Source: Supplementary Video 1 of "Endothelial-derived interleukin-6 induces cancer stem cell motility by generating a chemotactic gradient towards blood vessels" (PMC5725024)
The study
The authors ask how factors secreted by blood vessel endothelial cells, in particular interleukin-6, affect the behaviour of cancer stem cells from human head and neck squamous cell carcinoma. They define these cells by high ALDH activity and high CD44.

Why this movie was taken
It illustrates the microfluidic migration assay. ALDHhigh CD44high cells sorted from the UM-SCC-1 line were loaded into a collagen-coated device. Serum-free DMEM was in the left (cell-loading) inlet, and medium conditioned by primary human dermal microvascular endothelial cells (HDMEC) in the other inlet, to set up a gradient along the migration channels. No inhibitor is mentioned. Single greyscale transmitted-light view, no fluorescent marker described. Horizontal channels run across the field; the characters appear to be channel numbers moulded in the device. A red mark in the first frame is not explained. The paper does not state the field's orientation; the loading side is probably on the left. 287 frames, about 5 min apart; printed clock 0 to 23 h 50 min. Scale bar 90 µm.

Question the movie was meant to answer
What do individual sorted cells do in the device over about a day of exposure to the endothelial gradient?

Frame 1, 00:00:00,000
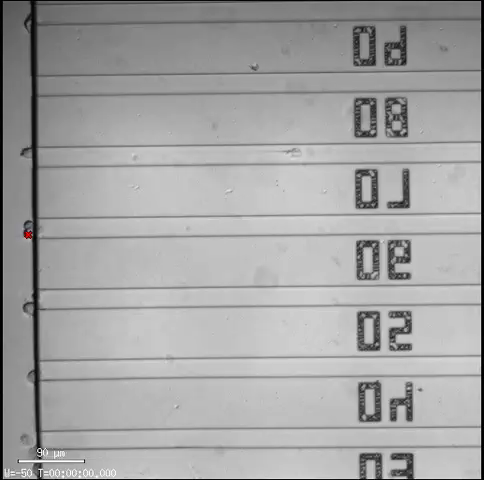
This device asks single head and neck cancer stem-like cells (ALDHhigh CD44high, sorted from UM-SCC-1) whether they will leave a serum-free chamber and crawl toward factors released by endothelial cells. The cells can grip the collagen coating through integrins and pull themselves along by actin protrusion at the front and myosin-driven contraction at the rear, while the narrow channels, roughly 25 µm wide, confine them to one axis. The conditioned medium should diffuse along each channel as a gradient. In other work, UM-SCC-1 cells need the IL-6 receptor for full STAT3 phosphorylation [PMC8542035], and IL-6 from these endothelial cells drives STAT3 phosphorylation in another tumour cell [PMC4016552], but neither the gradient nor the signalling is visible here.

At time zero most cells are still at the starting line: compact, mostly rounded bodies about 15 µm across sit in the loading chamber at or near the channel mouths, with little sign of spreading, as expected for recently loaded cells that have yet to build firm adhesions and polarity. A body already deep inside the channel between markings 08 and 07, with a thin process pointing back toward the loading side, is small, sharp and branched rather than rounded; it could be a cell carried in during loading, a dead cell or debris, and only movement would show it to be alive. The other channels hold no obvious cells, so later arrivals can be traced.

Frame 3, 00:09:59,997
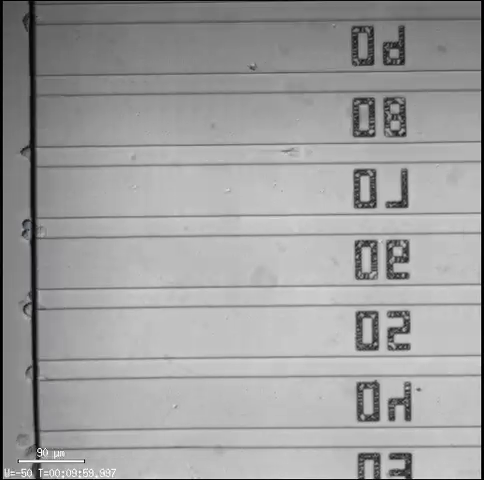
The first cell is now probing a channel. At the mouth between markings 07 and 06, one of the paired cells appears to push a thin, faint protrusion past the chamber edge. Only a trace was there at the start, and it now reaches roughly 10-15 µm inside while the thicker bodies stay in the chamber. The likely process is actin polymerisation driving a flat lamellipodium onto the collagen, with new integrin contacts holding it before myosin contraction pulls the body in. Ten minutes of probing cannot separate attraction to the endothelial factors from ordinary spreading on adhesive substrate.

At the mouth between 08 and 07, the waiting cell changes from domed to more wedge-shaped, probably as it begins to spread. The body farther inside that channel has not moved; its outline only looks softer as the focus settles, so nothing yet shows that it is alive. The remaining cells stay compact at the entrances.

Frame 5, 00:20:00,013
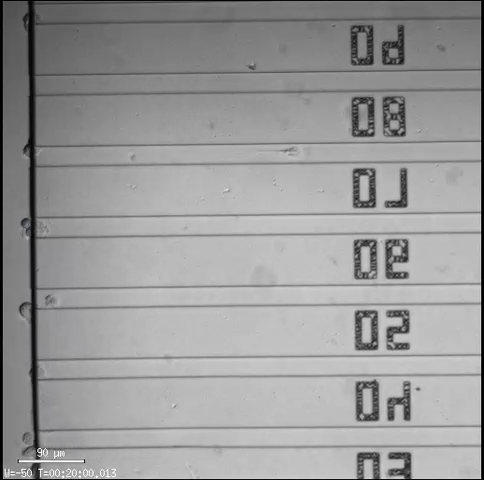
Several cells are now crossing from the chamber into the channels. Between 06 and 05, one of the pair has left the mouth, and a compact, granular body sits about 20 µm inside, clear of its rounded neighbour. It appeared there only in the last five minutes, which is fast for crawling, so slight flow may have helped. Between 05 and 04, the domed cell shrinks back from the chamber side as faint material appears inside, as if the body is following its front. Small protrusions also cross the edge between 08 and 07 and above 09.

Between 07 and 06, the granular sheet broadens to about 20 µm while the lower of the two chamber cells flattens against the edge and the upper stays round, so the sheet is probably the lower cell's growing protrusion. The inner body in the 08-07 channel keeps its place and form. Probably adhesion and actin-driven spreading underlie these entries; a response to endothelial factors remains unproven.

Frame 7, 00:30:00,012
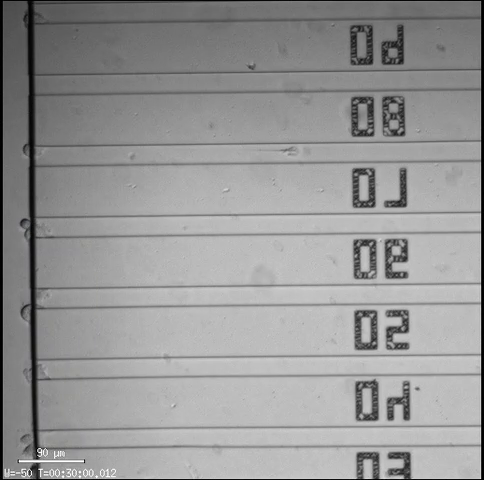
The cells at the entrances are now mainly spreading rather than travelling. Between 06 and 05, the compact body seen about 20 µm inside flattens into a faint, ragged sheet against one wall and reaches back almost to the mouth, while its neighbour stays rounded in the chamber. That small backward shift argues against steady inward flow now and suggests a living cell settling onto the collagen before it has a stable front.

Between 07 and 06, the granular sheet thins and its edge creeps to roughly 25 µm along one wall. Between 05 and 04, a cell now straddles the edge, with a lobe about 15-20 µm inside; short lamellae also widen between 08 and 07 and above 09. Probably Rac-driven branched actin and new integrin contacts spread these edges along floor and walls.

The inner body between 08 and 07 does not advance. No cell yet shows sustained directional migration, so the endothelial gradient's influence remains untested.

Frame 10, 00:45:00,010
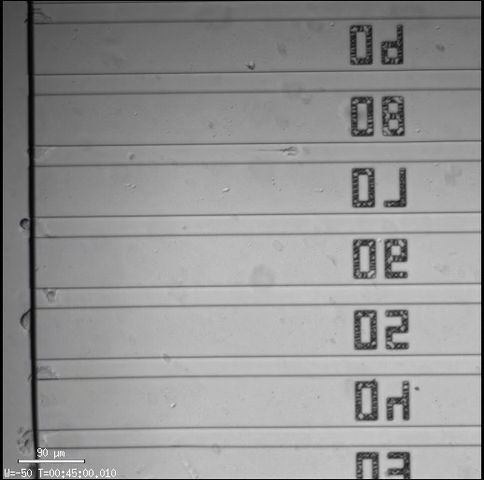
Individual cells are now moving their bodies into the channels, while others stall. Between 05 and 04, and above 09, most of the bulk on the chamber side has disappeared and a granular body lies inside. Between 08 and 07 the chamber dome shrinks as a granular wedge extends about 25 µm along one wall. Myosin contraction is probably drawing each body after its adhered front.

Between 06 and 05, the ragged sheet leaves the mouth and gathers into a compact body about 20 µm inside, roughly 10 µm of net progress in 15 minutes, most of it in the first ten. Its former neighbour instead slides along the chamber wall, away from the mouth.

Between 07 and 06, the lower chamber cell narrows, turns granular and has almost gone from the chamber, while its thin sheet holds a front about 15-20 µm inside; its body is therefore probably emptying into its own protrusion, leaving the round partner outside. These cells give no sign of a flow sweeping them all inward, but attraction to endothelial factors remains unproven. The inner body stays put.

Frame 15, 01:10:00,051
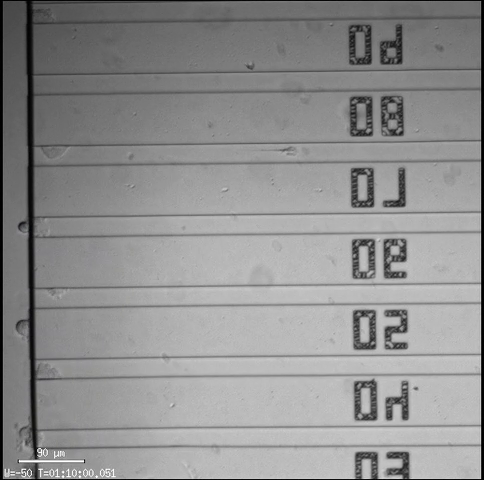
The first cell now migrates persistently. Between 08 and 07, the cell draws its last chamber-side bulk inside within about five minutes, then glides along one wall as a smooth, fan-shaped body. Its front advances steadily from roughly 25 to 50 µm inside, about 1 µm/min, and its rear clears the mouth by 10-15 µm. Front protrusion and rear release are therefore coupled, probably by a broad actin lamella ahead and myosin-driven retraction behind.

Between 06 and 05, the compact cell briefly stretches across the channel, rounds up, then flattens along one wall, gaining only about 10 µm at its centre; its adhesion and polarity still seem unstable. Between 07 and 06, the lower cell has wholly left the chamber by about 00:55 and lies as a thin, granular sheet across the mouth, its front wavering 15-25 µm inside, while its round partner waits outside. The entrants between 05 and 04 and above 09 barely advance, and the chamber cell keeps sliding along the wall. The inner body stays put. Inward persistence fits chemotaxis, but confinement alone could also produce it.

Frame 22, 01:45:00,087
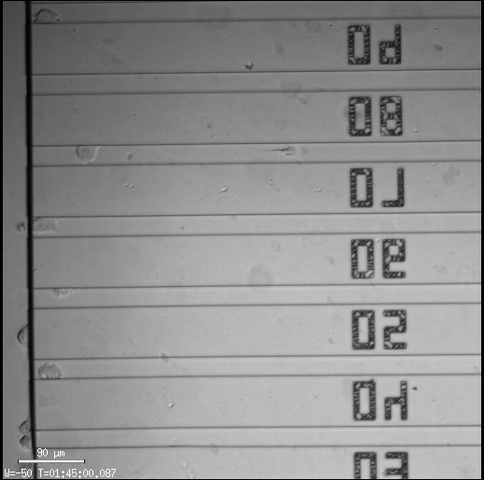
The cell between 08 and 07 sustains its persistent crawl: its centre moves from about 30 to 75 µm inside in 35 minutes, a little over 1 µm/min without reversing. It repeatedly reshapes, from a wall-hugging fan to a wedge touching both walls, then a rounded body behind a crescent-shaped lamella. Actin probably keeps renewing one front while myosin and adhesion turnover free the rear, so polarity survives these changes.

Between 07 and 06, the ragged sheet consolidates into a smoother body filling the channel width, its front now about 30 µm inside. The round chamber cell behind it shrinks abruptly, within one five-minute step at about 01:35, to a small granular remnant; it may have collapsed, or passed much of its bulk inside. Between 06 and 05, the cell gains only about 10 µm along its wall, with a thin leading edge. The entrants above 09 and between 05 and 04 draw up into domes without clear advance, and the 05-04 cell begins to show a clear spot near its rear. The inner body remains still.

Such unequal speeds in neighbouring channels suggest that cell-specific polarity and adhesion limit migration; chemotaxis remains unproven.

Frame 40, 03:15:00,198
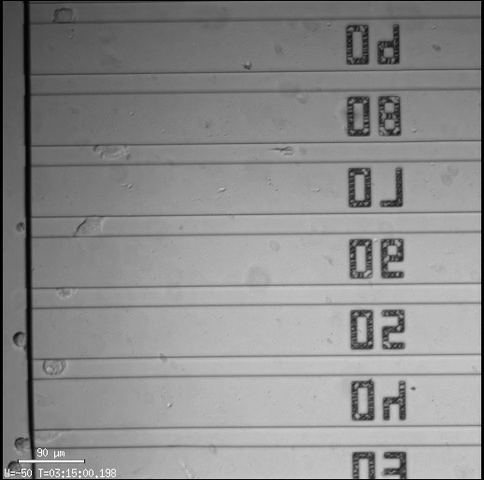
The lead migrator changes as the cell between 07 and 06 settles into persistent migration, its centre moving from about 15 to 80 µm inside in 90 minutes, or 0.7 µm/min. It swings between wedge and slanted shapes, a thin lamella ahead and a tapered rear pinned to one wall, so actin protrusion and myosin-driven tail release are probably well coupled. It leaves the small chamber body behind, making that body more likely separate than feeding material inward.

Between 08 and 07, the former leader becomes ragged and granular, gaining only 35-40 µm and nearly stalling in the last half hour; its polarity has probably weakened. Above 09, a previously stalled cell advances about 25 µm, mostly after 02:15. Between 04 and 03 a new cell enters: the upper of two bodies waiting at that mouth empties out of the chamber between about 02:20 and 02:50 as a faint sheet spreads along the channel wall.

Between 05 and 04 the cell rounds up by 02:15, and its clear spot grows into a distinct compartment, probably a fluid-filled vacuole. Between 06 and 05 the cell barely moves. The inner body remains still. Net movement is still inward but asynchronous, which fits guidance, though confinement could also produce it.

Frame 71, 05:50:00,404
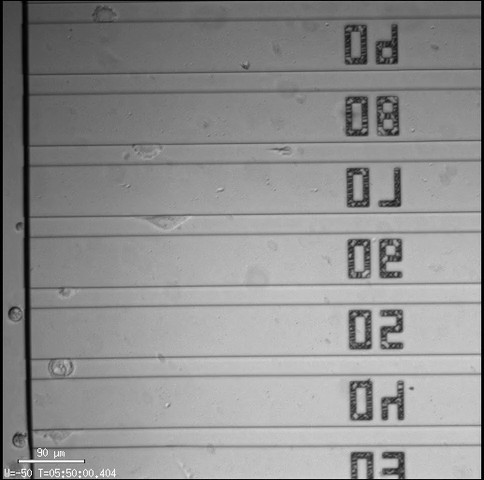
Migration is now sustained in several channels, each cell keeping its own speed. The cell between 07 and 06 gains roughly 105-110 µm in 155 minutes, still about 0.7 µm/min, and overtakes the former leader. It crawls as a wedge with a thin front along one wall, then stretches into a spindle about 75 µm long; its rear is probably releasing more slowly than its front advances.

The former leader between 08 and 07 did not lose its polarity for good: still granular, it creeps on about 45-50 µm. The cell above 09 gains some 60 µm, and the faint sheet between 04 and 03 moves about 20 µm, confirming a living entrant.

Between 05 and 04, the rounded cell gains barely 10 µm while its clear compartment enlarges and is divided by strands or a smaller inner body, possibly vacuoles of stress or fluid uptake, or an engulfed cell. The cell between 06 and 05 and the inner body stay put. A round chamber cell near 05 moves back toward a mouth, mostly after 04:30. The lack of clear net reversals in channels fits guidance, but confined persistence remains an alternative.

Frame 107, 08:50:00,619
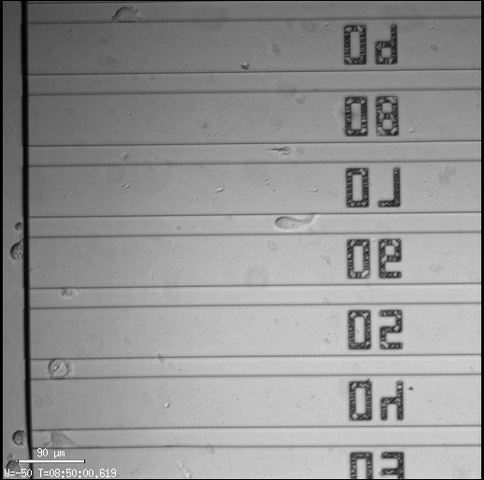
Persistence, failure and reversal now separate the cells. The leader between 07 and 06 gains about 175 µm in three hours. It hesitates around 06:50, stretched along one wall, then crawls without reversing at up to about 1.3 µm/min, as a rounded rear body behind a thin front that follows the wall, so actin protrusion and myosin-driven rear release are probably tightly coupled.

The former leader between 08 and 07 stops about 160 µm inside, contracts into a ragged, bumpy ball by 07:20 and lets go between 07:40 and 07:45. A smaller granular body, probably that cell or a large piece of it, then sits only about 10 µm from the loading mouth and is gone by 07:50. Some 150 µm in five minutes is far too fast for crawling, so a dying, detached cell was probably carried by fluid moving toward the loading chamber, against the direction of migration. No daughters appear.

Above 09, the cell advances about 55 µm by 07:45, then backs up roughly 30 µm while still spread. Between 04 and 03, the cell slips back about 15 µm by 07:30, crosses to the opposite wall around 08:00 and regains the loss. Confinement and any gradient therefore do not enforce one direction; drag on weakly attached cells could contribute, though the leader keeps going. The chamber cell passes the 06-05 mouth without entering. The others make little net progress.

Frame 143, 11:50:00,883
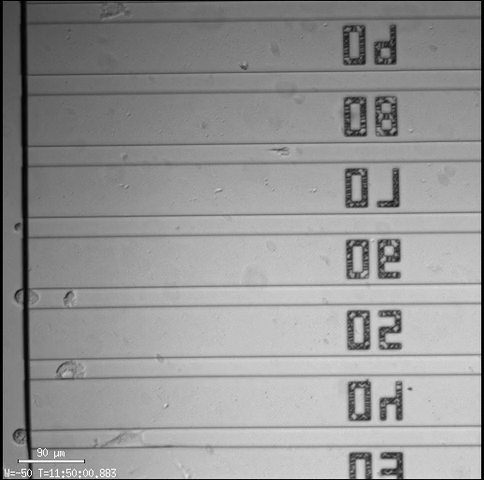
The leading cell now migrates at its fastest and most persistent. Between 07 and 06 it covers about 220 µm in two hours, rising from roughly 1.2 to about 2 µm/min between 09:20 and 10:20, and leaves the field by about 11:10. Other tumour cells in channels of similar width average about 1.8 µm/min up a serum gradient [PMC3261140]. Its compact body behind a thin front suggests actin protrusion and rear contraction are tightly coupled; a changing gradient could also contribute, but cannot be seen.

The wandering chamber cell reverses, returns to the 06-05 mouth by about 10:20 and sends in a lamella. The lamella later draws back, but by 11:50 the body bulges through the entrance, probably as cortical myosin squeezes it forward.

Between 04 and 03, the flat cell stretches and advances about 85 µm. The vacuolated cell between 05 and 04 respreads and gains about 15 µm despite its clear compartment. Above 09, the cell loses its steady polarity: it goes forward to about 140 µm, falls back to about 100 µm by 11:10, changes walls and recovers only partly, a small net retreat. Between 06 and 05, the ragged cell contracts. The inner body stays still.

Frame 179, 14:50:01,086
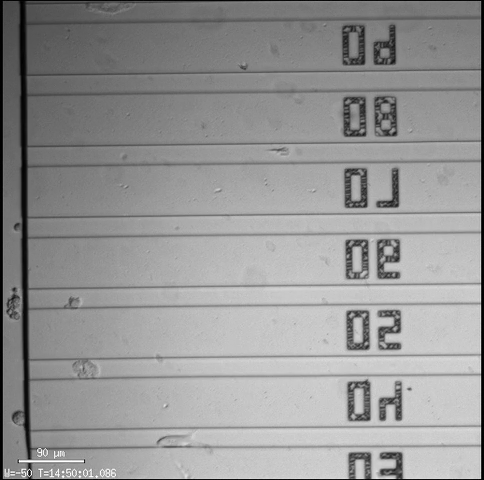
The cell at the 06-05 mouth now appears to be dying rather than entering. Its rounded body draws back into the chamber by 12:20, grows bumpy, and by 12:50 breaks into a lobed cluster that stays in place. Apoptotic blebbing is likely, with caspase-cleaved ROCK1 driving contraction and blebbing as in other cells [PMC8087448], although failed mitosis could also start this way. Its earlier bulge was therefore perhaps rounding before death, not squeezing forward as I suggested.

Between 04 and 03, the cell reshapes for about two hours with little advance, then gathers into a compact, elongated body and moves roughly 45 µm in the last hour, probably as its rear adhesions release. Between 05 and 04, the vacuolated cell gains about 20 µm and its clear compartment shrinks away after 13:50, perhaps by emptying or collapsing; the cell was therefore stressed but not doomed.

Above 09, the cell shuttles: it falls back to about 90 µm by 12:50, runs forward to about 140 µm by 13:50, stretches out along its wall and returns to about 95 µm by 14:25. It can clearly crawl, so what it lacks is a lasting front; its polarity reverses every hour or so, as though any guidance here is weak or poorly read. The chamber cell by the 04-03 mouth slides away from it, mostly after 14:20.

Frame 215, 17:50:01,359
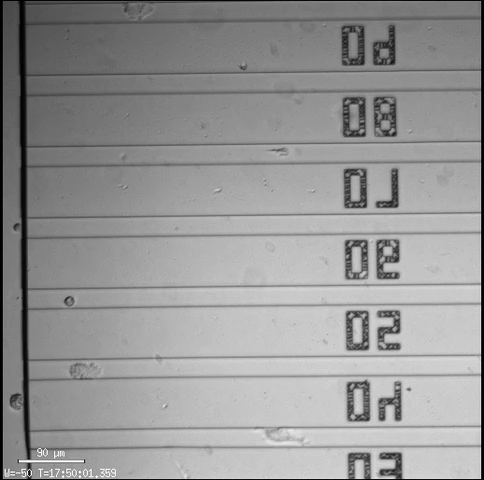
Death and migration now run side by side. At the 06-05 mouth, the lobed cluster breaks apart by 16:20, one part shifting along the chamber wall, and only specks remain by 17:20; this strengthens the apoptosis reading, since failed mitosis need not fragment the cell. Inside that channel, the ragged cell draws in its projections and becomes a small, smooth sphere by 16:50. It then stays round for an hour without dividing, so loss of adhesion or death is more likely than mitosis.

Between 04 and 03, the cell gains roughly 145 µm, about 0.8 µm/min on average. It advances mainly as a stretched spindle and slows around 16:20 and again near 17:50, when it looks broader and ragged, suggesting cycles of extension and rear release. Above 09, the cell keeps shuttling, forward to about 140 µm near 16:10 and back to about 110 µm by 17:20; only in the last half hour does it break out of this range, for a net gain of about 40 µm.

The cell between 05 and 04 keeps remodelling its edge without clear progress, and the chamber cell creeps about 20 µm toward that mouth. Survival and polarity probably limit who migrates.

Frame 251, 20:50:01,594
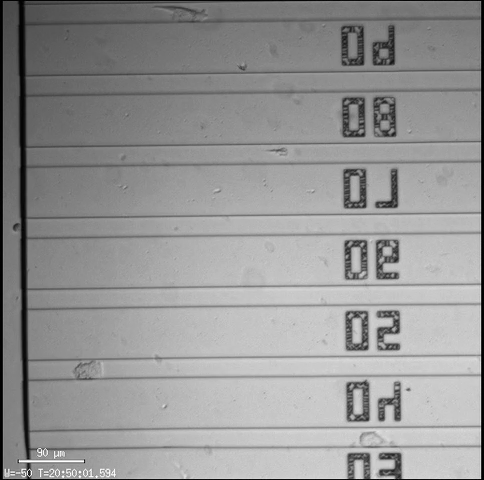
Migration is now down to two cells, both advancing in bursts. Between 04 and 03, the cell gains about 120 µm, still near 0.7 µm/min on average: quick at first, slowing as it spreads between both walls, then jumping roughly 40 µm between about 19:30 and 20:00 as its extended rear pulls forward. It then contracts into a compact body and nearly stalls. Actin protrusion probably stores tension that myosin and adhesion release discharge in steps.

Above 09, the cell gains most of its roughly 60 µm by 18:30, then hesitates with a slight reversal; it ends stretched, its tail still held along one wall.

Other cells are dying. Between 06 and 05, the sphere sits still until 18:50, turns lobed and slips about 10 µm toward the loading chamber at 18:55, and is gone by 19:00. Like the cell lost earlier from the 08-07 channel, it leaves in the loading direction once detached, which again suggests slow fluid movement against the migrating cells. The chamber cell near 04 breaks into a lobed cluster at 18:00; five minutes later what is probably the same cluster lies some 75 µm along the chamber wall, and it has gone by about 18:50. Another lobed, granular cluster drifts past 09 between 18:45 and 19:50, more like a dying cell than a migrant. Between 05 and 04, the cell keeps reshaping in place. Migration remains inward on balance but highly cell-specific, so guidance is still unproven.

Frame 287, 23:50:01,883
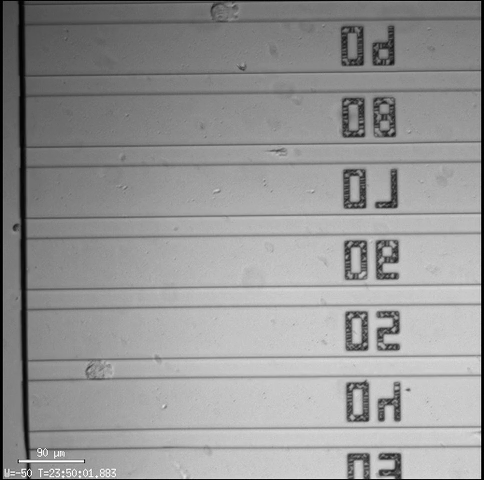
Migration ends with a second cell crossing the whole visible channel. Between 04 and 03, the cell that had nearly stalled lengthens along one wall, then pulls up its rear repeatedly, covering roughly 130 µm by 23:20 (about 1 µm/min at first, then slower) until almost all of it has left the field. Its contraction was therefore probably a pause between protrusion and rear release, not lost polarity.

Above 09, the cell frees its trailing tail and gathers about 30 µm forward by 21:50, slips back briefly around 22:50, recovers, and ends rounded some 270 µm inside. Between 05 and 04, the formerly vacuolated cell, still alive, gains about 15 µm, mostly in the last half hour. The inner body has not moved all day, so it was probably debris or a dead cell.

Net progress is inward, yet several cells failed or disappeared. Without a no-gradient or IL-6-blocked comparison, this fits attraction to endothelial factors but cannot prove it.

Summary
Sorted cancer stem-like cells adhere to collagen in a serum-free chamber and crawl into narrow channels that should carry a gradient of endothelial factors. Actin protrusion at the front and myosin-driven rear release probably power this crawling; neither these molecules nor the gradient is visible. The cells start rounded, spread at the mouths within 10-30 min, and move into several channels by 00:45. From about 01:10 they diverge. The 08-07 cell leads at about 1 µm/min, becomes granular, rounds up, detaches at 07:40-07:45 and is apparently carried back to the loading mouth. The 07-06 cell starts later, accelerates to about 2 µm/min and leaves the field by about 11:10. The 04-03 cell enters at about 02:30, advances by stretching and contracting, and has almost all left by 23:20. The cell above 09 goes inward to 160 µm, shuttles between about 90 and 140 µm for hours, then ends near 270 µm, while the 05-04 cell reaches only about 100 µm. The 06-05 cell stalls, rounds and vanishes by 19:00. Two chamber cells break into lobed clusters, one at the 06-05 mouth from about 12:20 and one near 04 at 18:00, probably by apoptosis.

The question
The movie answers this clearly as description: individual cells enter the channels and many crawl toward the presumed conditioned-medium side, each at its own pace. Of six traced entrants, two cross the visible channel, two remain inside and two disappear (compare 00:00, 00:45, 03:15, 14:50 and 23:50). It answers only partly whether endothelial factors attract them. Net displacement of the motile cells is inward, but cells starting at one end of a channel can make sustained progress only inward, and tumour cells in straight channels can persist without help from a gradient [PMC3112217]. The cell above 09 reverses repeatedly between 07:45 and 17:20, and the 04-03 cell slips back near 07:30. Attraction, faster random motility, confinement and a response to flow remain possible, and IL-6 is untested without gradient-free or blocked controls.

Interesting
First, detached bodies leave toward the loading side: about 150 µm within five minutes in the 08-07 channel (07:40-07:45), and a short slip before loss in the 06-05 channel (18:55). Slow flow from the conditioned side would explain both, would flatten the expected diffusion gradient, and could itself bias migration, since tumour cells in other systems can move upstream or downstream under flow [PMC10995429]. The large displacement is clear, but two events do not prove steady flow. Tracer beads and dextran in the channels, with equal and reversed reservoir heights, would test it.

Second, the 07-06 cell roughly triples its speed from about 0.7 to about 2 µm/min as it travels, which could reflect higher factor concentration deeper in the channel or maturing polarity. The speed change is clear, its cause is not; the 04-03 cell shows no such rise, and the cell above 09 turns back. Compare speed and reversals against position in graded, uniform and reversed media.

Third, the 05-04 cell develops a clear compartment from about 01:30, large and divided by 05:50, loses it after 13:50 and survives all day, while the 08-07, 06-05 and two chamber cells die or detach within roughly 165 µm of the serum-free side. I saw no division. The compartment may be macropinocytosis, reversible stress or an engulfed neighbour, and endothelial factors may support survival as well as movement; confidence is low with so few cells. Dextran uptake, LysoTracker, differently labelled cells and caspase-3/7 dyes, with serum or IL-6 added to the loading side, would separate these.

